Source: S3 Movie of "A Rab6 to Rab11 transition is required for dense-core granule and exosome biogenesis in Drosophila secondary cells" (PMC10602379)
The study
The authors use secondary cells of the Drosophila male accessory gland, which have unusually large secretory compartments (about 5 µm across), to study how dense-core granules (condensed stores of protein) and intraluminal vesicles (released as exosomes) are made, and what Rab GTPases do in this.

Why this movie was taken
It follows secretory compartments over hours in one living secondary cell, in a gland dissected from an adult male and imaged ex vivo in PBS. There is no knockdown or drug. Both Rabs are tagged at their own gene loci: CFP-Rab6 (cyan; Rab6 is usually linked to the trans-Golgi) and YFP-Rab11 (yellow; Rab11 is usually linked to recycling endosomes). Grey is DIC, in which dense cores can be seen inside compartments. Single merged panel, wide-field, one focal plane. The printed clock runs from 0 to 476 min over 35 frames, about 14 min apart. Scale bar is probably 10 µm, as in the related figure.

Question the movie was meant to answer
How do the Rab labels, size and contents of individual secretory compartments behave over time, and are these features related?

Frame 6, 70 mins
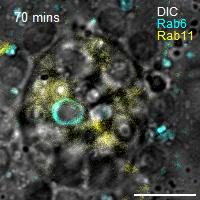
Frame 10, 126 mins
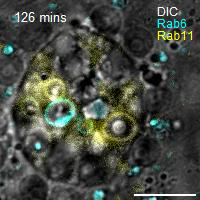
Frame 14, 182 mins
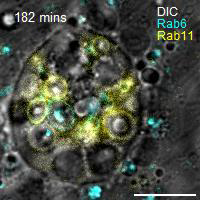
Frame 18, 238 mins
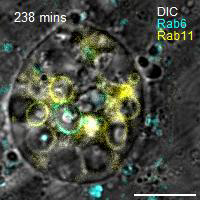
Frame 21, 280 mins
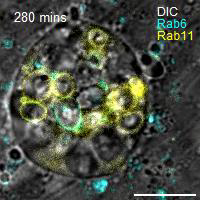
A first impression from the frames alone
Rab6 forms a thick cap, then an internal mass, and the mass breaks up as the core appears. Seen: the lumen becomes textured at 84 min. Rab6 collects into a crescent much thicker than the rim, with a nearly straight inner edge (112-140). It lies inside the lumen at 154-182 while the rim is patchy. The mass then fragments as the rim regains Rab6 together with Rab11 (196), and a rounded core appears by 210-238. Established: a cytosolic Rab can enter a lumen only with inward-budded membrane. Inference: a localised burst of inward budding, or a condensed layer wetting one Rab6-rich membrane domain, may come just before core assembly, with vesicle surfaces helping to seed or gather the condensate. The order cap, internal mass, fragmentation, core is more specific than a simple Rab6-to-Rab11 exchange. This is one compartment in one plane, and an obliquely viewed fold could mimic the cap.

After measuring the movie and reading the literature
Rab6 patch moves inside before core grows
In one maturing storage compartment, the marker Rab6 thickens on one side of the membrane and then lies as a clump inside that shrinks while the dense core grows; the paper already reports the Rab6 build-up and the internal vesicles before the core.

The decisive tests cannot be run on this movie: there is no z-stack, membrane marker or core-protein label. The full sequence is seen in one compartment and in 0 of 3 other movies.

Secondary cells build dense cores inside very large compartments while the coat changes from Rab6 to Rab11. The first reader proposed that Rab6 forms a cap, the cap becomes an internal mass, and the mass breaks up as the core appears.

What is seen: after shrinkage to about 2.4-2.5 um radius, a bright patch of 2.7-3.8 um2 sits on one side at 84-140 min. Its centroid moves from 0.78 of the radius at 98 min to 0.33 at 168, and the inner share of Rab6 rises from 0.06 to 0.49, then falls to 0.13 at 224. Shifting the outlines 300 times keeps this pattern.

What goes against it: comparable patches exist at 14-28 and 56-70 min, on other sides. Total decoded Rab6 falls by over half from 140 to 168 min, so the rising share partly reflects lost rim signal, and a local plane change is possible. The rim at 168 min is continuous in the authors' CFP panel. White, core-like area fluctuates at 84-224 min and rises securely only by 238-252, whereas the authors score a core at 168. Break-up before the core is therefore not established.

In S4, Rab6 enters from one side but stays as a cloud, with no thick cap and no DIC. The S1 internal body is white in all channels and is not a secure Rab6 match. S2 has no matching sequence.

The paper states shrinkage, internal vesicles and 'transient dense accumulations of Rab6 on the inside of the limiting membrane' just before core formation, and follows this compartment in Fig 3. Its model places vesicles before the core. Unreported is only the inward shift and decline between its chosen frames.

Clustered Rab6 vesicles budding in near the core is the best reading (about 65%, inferred); a fold or tilted membrane is the main rival (about 23%). Seeding of the core is untested here and disfavoured: some ESCRT knockdowns remove vesicles but leave core number unaffected, and MFAS loss leaves vesicles without cores. Clustering may still shape cores.

Verdict: real but mostly published, with one small unreplicated detail.

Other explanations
(a) Oblique or folded limiting membrane, or rolling of the compartment through one focal plane, about 23%. For: patch direction jumps, earlier patches vanish, shrinkage leaves excess membrane, total decoded Rab6 drops by over half at 140-168, which suits a plane change. Against: mass lies inside a closed rim in Fig 3C'. A small out-of-plane shift of this compartment is not excluded by whole-cell sharpness. It may explain the cap even if the later mass is vesicles.
(b) Condensed protein cloud wetting a membrane domain and carrying Rab6 membrane, about 7%. For: GFP-MFAS clouds contact the limiting membrane before mini-cores. Against: no core label here; Rab6 patch shrinks as the white body grows.
(c) Fusion or overlap of a neighbouring Rab6 vesicle, about 3%. No merging seen at 98-140 min, but frames are 14 min apart.
(d) Display, saturation, colour mixing, compression, about 2% for the whole sequence; they do affect rim patchiness and white area. The internal mass is in the authors' CFP panel.

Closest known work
Nearest: PMC10602379 (source, opened): same compartment, transient Rab6 accumulation inside the membrane, ILVs before core. Left as new: only the 84-224 min detail, that the patch moves inward and then declines, n = 1. PMC12361456 (opened, passages): live GFP-MFAS at 60-90 s intervals shows clouds touching the limiting membrane, then mini-cores fusing within 30 min, or one aggregation event; core protein, not a Rab6 cap. PMC8602309 (opened, passages): GAPDH2 loss gives small peripheral cores with ILVs around them; proposes clustered ILVs stabilise the core. PMC9986085 (opened, passages): some ESCRT knockdowns uncouple ILVs from core number. PMC9526250 (not opened; abstract): granin phase separation.

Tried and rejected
Automatic circle fits failed at 154, 168 and 196 min; hand-set ellipses used and stress-tested by jitter. White area as a core-onset clock rejected: it fluctuates and depends on threshold. Patchy rim rejected for 168 min against Fig 3C'. Single fixed cap before 98 min rejected by patch direction. S1 internal body as a Rab6 repeat rejected: near white in all channels. Searches on vesicle-templated cores and cargo wetting gave no closer paper.

